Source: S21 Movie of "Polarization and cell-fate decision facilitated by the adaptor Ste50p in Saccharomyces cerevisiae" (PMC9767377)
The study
The authors treat Saccharomyces cerevisiae with the mating pheromone α-factor and follow single cells by time-lapse microscopy. They ask how the location and amount of Ste50p, an adaptor in the pheromone signalling pathway, relate to what each cell does. Cells exposed to pheromone may arrest, keep budding, or grow a mating projection called a shmoo.

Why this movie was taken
It is one of a set of example movies of individual cells or mother/daughter pairs, used to catalogue cell behaviour in 2 µM α-factor. The strain used in the study lacks its own STE50 and BAR1 and carries GFP-tagged STE50 under its natural promoter on a low-copy plasmid. Left panel: Ste50p-GFP fluorescence (green), reporting where and how much Ste50p is present. Right panel: the same field in DIC (grey), showing cell shape. The paper describes imaging every 10 min for 8 to 12 h; the file has 49 frames. No clock or scale bar is visible in the frames provided.

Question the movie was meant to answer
What does each cell of a mother/daughter pair do in pheromone, and how does its Ste50p-GFP signal behave over time?

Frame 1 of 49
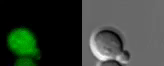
This MATa yeast cell has already passed Start: it carries a small bud, so it is probably in S or early G2 and committed to finishing this division despite the pheromone.

From other work, α-factor binds the receptor Ste2p and frees Gβγ, which recruits the scaffold Ste5p and activates the kinase cascade Ste20p, Ste11p, Ste7p, then Fus3p/Kss1p. Ste50p binds Ste11p and helps bring it to the membrane, where Ste20p can activate it. Fus3p then acts through Far1p to hold cells in G1, while Cdc42p-directed growth builds a shmoo. High G1 cyclin–CDK activity blunts this signalling after Start, which is why budded cells usually divide before they arrest. Without the Bar1p protease, these cells cannot degrade α-factor, so the stimulus should persist.

Ste50p-GFP, the only Ste50p here, fills the mother's cytoplasm with no clear cortical patch. The bud looks dimmer, probably because it is so thin. A neighbour, partly out of view, has a weaker signal, perhaps reflecting plasmid copy number, cell state or focus.

The experiment asks whether mother and daughter, once separated, will arrest, bud again or shmoo, and whether Ste50p's amount and location track that choice.

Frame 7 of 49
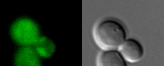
The mother is carrying through the division she was committed to: over about 60 min, at the stated 10 min interval, the bud grows steadily to roughly two-thirds of her diameter while she barely enlarges. Growth is therefore still going into the bud, and pheromone has not diverted it into a shmoo. From other work, a bud this large is usually in G2/M, but without a nuclear or septin marker I cannot say whether mitosis or cytokinesis has happened.

Ste50p-GFP stays diffuse in the mother, without a clear cortical patch. In the bud it becomes uneven late in the interval: a brighter zone builds beside the neighbouring cell, around a dimmer interior. A vacuole excluding the protein and crowding the cytoplasm to one side would probably explain this, though true local enrichment is possible. The bud's earlier dimness was therefore perhaps not only thinness, since much of it stays dimmer than the mother even at this size.

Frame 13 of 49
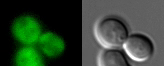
The mother and daughter are probably finishing the division they began before arrest. Over about 60 min the daughter grows to more than four-fifths of the mother's diameter, and late in the interval it swings outward and the junction narrows to a clearer gap. Such a shift suggests the septum is being loosened after cytokinesis, though growth pressing against the neighbour could also lever the daughter away. Neither cell shows a shmoo or new bud, so their response to pheromone is still unseen.

In the mother, a round zone poor in Ste50p-GFP appears, shifts and fades, probably a vacuole moving through the focal plane. The daughter's Ste50p-GFP is brightest in two zones flanking a dimmer centre. The zone beside the neighbour fades by the end, but the one at the neck becomes the brightest spot in the pair at frame 11 and persists at frame 13. A vacuole crowding cytoplasm to both flanks would probably explain the pair of zones; a pool of Ste50p at the division site is possible, but no neck marker tests it.

The neighbour's signal rises steadily and now exceeds the mother's. It may be accumulating Ste50p, though a focus change could contribute; the initial difference therefore did not mark a fixed low-expressing cell.

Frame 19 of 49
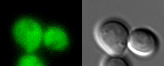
The mother now appears to enter the pheromone programme. Over about 60 min she changes from round to pear-shaped, tapering toward the neighbour from about the middle of the interval. The broad, neckless taper suggests an early shmoo rather than a bud, though a blunt bud or squeezing by neighbours is not excluded. It forms on the flank next to the daughter junction. In other work, marks left by division can direct the shmoo at very high pheromone, whereas at lower doses its site is random relative to them (PMC4831791); 2 µM is probably high enough for the former. Fus3p/Far1p arrest and Cdc42p-directed secretion probably underlie this, but neither is marked here.

Ste50p-GFP fills the taper but does not concentrate there: the mother's brighter half increasingly faces the daughter, by roughly 20%, without a discrete cortical crescent. The daughter brightens to about the mother's level while growing little, so Ste50p may be accumulating in both, with focus a possible contributor. Her mother-facing side is repeatedly brighter too, but the zone is broad and variable, so organelle exclusion remains plausible. A dark gap now separates the pair's signals, supporting completed cytokinesis, and the daughter has neither projection nor bud.

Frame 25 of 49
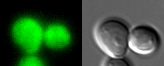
The mother keeps growing at the site she chose, which strengthens the shmoo reading. Over about 60 min her taper lengthens slightly and its daughter-side flank straightens, while the body hardly widens. The projection stays broad and continuous with the body, with no bud neck. Growth is slow, perhaps partly because the neighbour blocks the tip. Granular structures shift within the tapered half, probably vacuolar rearrangement or organelle traffic; secretory vesicles would be too small to resolve.

Ste50p-GFP rises in both mother and daughter, with flicker, while the visible part of the neighbour does not brighten. That argues against a purely field-wide imaging change and favours accumulation, perhaps because synthesis continues without division to dilute it. The mother still shows no tip crescent, and Ste50p fills her cytoplasm.

The daughter enlarges only slightly and remains unbudded. G1 arrest is likely, though small daughters normally have a long G1. Her brightest zone shifts between frames, so stable polarisation remains unsupported.

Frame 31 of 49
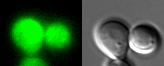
The mother remains in the pheromone programme and seems to extend her shmoo past the obstacle. For the first 30 min her rounded tip abuts the neighbour. From about frame 29 its end outline is lost and the two cells overlap, so the tip is probably growing over or under the neighbour, although the neighbour tilting or shifting could look similar. Her body barely widens and no bud neck forms, consistent with continued polarised growth.

Ste50p-GFP rises further in the mother, mainly in her rounded body, while the projection stays dimmer. That argues against a lasting shmoo-tip pool. A thinner or out-of-focus tip could explain the dimness, and a small cortical pool could still be hidden. About half of her interior now reaches the display limit, so her true rise and any pattern within the body cannot be read.

The daughter brightens early, then levels off; she ends less saturated than the mother, which may partly reflect her smaller size. She stays round and unbudded, enlarging only slightly: consistent with G1 arrest without visible polarisation. Her brighter zones still shift.

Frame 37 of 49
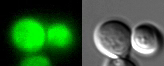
The mother's shmoo growth appears to have stalled. Over about 60 min her tip advances no further in DIC, and her daughter-side flank becomes more rounded as the body widens slightly. Growth may be spreading beyond the blocked tip, though a small tilt would also make her look rounder. The tip still overlaps the neighbour's edge, so it may have lodged there, but it is not growing past.

Ste50p-GFP in the taper is visible at first, then fades within about 30 min, leaving a rounded signal separated from the neighbour's. The tip therefore holds no lasting visible pool. From about frame 35 her daughter-facing half is again clearly brighter than the opposite side, the same bias she showed before her signal neared the display limit. A vacuole in the outer half probably explains it, since the bright zone is broad rather than cortical. Glow from the adjoining daughter may add a little, and a polarity shift toward her is possible but produces no outgrowth.

The daughter remains round and unbudded, with little net growth, consistent with continued G1 arrest. Her Ste50p-GFP flickers around a plateau, and the dark gap between the pair deepens.

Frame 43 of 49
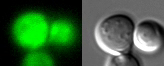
The mother still appears arrested, and her shmoo remains stalled. Over about 60 min her taper stays against the neighbour without visible advance, while her body enlarges only slightly and her daughter-facing shoulder fills out. Slow, poorly focused growth would explain this, though a small tilt could too. She forms no bud or second projection.

Her interior reorganises more clearly. From about frame 39, discrete granules become prominent, and by frame 41 some surround a smoother central region. They could be lipid droplets or small vacuoles. The Ste50p-GFP-poor zone shifts from her outer side toward the end opposite the shmoo, so the bright zone still faces the daughter but now leans toward the shmoo side. A dim zone that moves without any change in outgrowth favours organelle exclusion; no cortical crescent appears.

The daughter remains unbudded and almost unchanged in size, though her outer edge leaves the DIC view and only fluorescence covers that side. Her Ste50p-GFP declines modestly and becomes patchier. The haze around her grows and the neighbour also dims slightly, so defocus or bleaching is at least as likely as turnover.

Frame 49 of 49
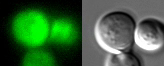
The mother and daughter end the movie apparently still arrested, with neither rebudding: the mother's blunt shmoo stays against the neighbour without extending while her body keeps rounding, and the daughter shows no projection in view.

The mother's interior keeps rearranging. From about frame 46 her granules lie mostly in the outer half, while the daughter-facing half looks smoother. Ste50p-GFP follows this split, and the contrast sharpens as the granular half dims while the smooth half stays bright. A vacuole or cluster of organelles displacing cytoplasm probably explains it. The bright zone faces the daughter without a cortical crescent or new outgrowth, so it still does not mark a growth site.

Granules become prominent in the daughter from frame 47, perhaps vacuolar or lipid remodelling, though focus could contribute. Her Ste50p-GFP declines slightly, but the neighbour and the mother's outer half dim too, so bleaching or focus is as plausible as turnover.

Overall, the pair divided, then only the mother visibly polarised. Both accumulated Ste50p to a similar brightness until the signal neared the display limit, so this pair gives no sign that its amount determined their fates.

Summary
Pheromone signalling normally arrests yeast in G1 and redirects growth into a shmoo, but a cell past Start usually finishes dividing first. The mother follows that order. Taking 10 min per frame, her small bud (frame 1) grows over about 120 min to more than four-fifths of her diameter (frame 13), when a gap first appears between their signals; the pair is clearly separate by about 180 min. Neither cell then rebuds through 480 min, consistent with G1 arrest.

Between about 120 and 240 min the mother becomes pear-shaped, probably a broad shmoo beside her division site. The taper then abuts and overlaps the neighbour and stalls; by 360–480 min her body is wider and rounder, so growth seems to have become less polarised. The daughter stays round.

Ste50p-GFP, which serves the Ste11p step of the cascade, stays largely cytoplasmic. It rises in both cells from about 150 min until roughly 270–320 min, probably because synthesis continues without division to dilute it. From separation onward it is usually brighter in the mother's daughter-facing half than in the half away from the daughter. Later it dims in her outer half, while the daughter's signal plateaus, then declines modestly.

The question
The movie answers this partly. The mother completes one division (frames 1–13), does not rebud and probably makes a short, blunt shmoo (frames 16–25) that never extends far (frames 37–49). The daughter remains round and unbudded after separation. Ste50p-GFP rises about equally in both until it nears the display limit (frames 16–26); after that the mother is more saturated, but amounts cannot be compared. No lasting shmoo-tip crescent is visible, and the taper is never the brightest part of the mother. The shmoo call is uncertain because the neighbour may distort or hide the tip, and a projection from the daughter out of the focal plane, or past her cropped outer edge late on, could be missed. One pair cannot show whether Ste50p directs either fate.

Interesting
1. The mother tapers while the daughter never visibly polarises, although their Ste50p-GFP was similar through frames 18–26. Cell size, age or cell-cycle position may matter more than Ste50p amount. Confidence is low with one pair. Many pairs, with Whi5p and Bem1p or Spa2p markers, could separate arrest from polarity.

2. The mother's taper stalls against the neighbour while her body rounds. Contact may block the tip, or her polarity site may have dispersed as signalling adapted; in other work, G1-arrested cells that do not shmoo grow evenly into large spheres (PMC4831791). The stall is fairly clear; its cause is not. Comparing isolated and touching cells, with a Cdc42-GTP reporter and z-stacks, would test this.

3. The mother's Ste50p-GFP stays biased toward the daughter's side rather than the shmoo, apart from frames where saturation largely masks any pattern, and by frame 49 the dimmer half is the granular one. Displacement of cytoplasm by vacuoles or other organelles is the likeliest explanation, with moderate confidence; glow from the daughter or selective Ste50p enrichment near the old division site remains possible. Free cytosolic mCherry as a ratio control, plus vacuole and lipid-droplet dyes, would decide it.

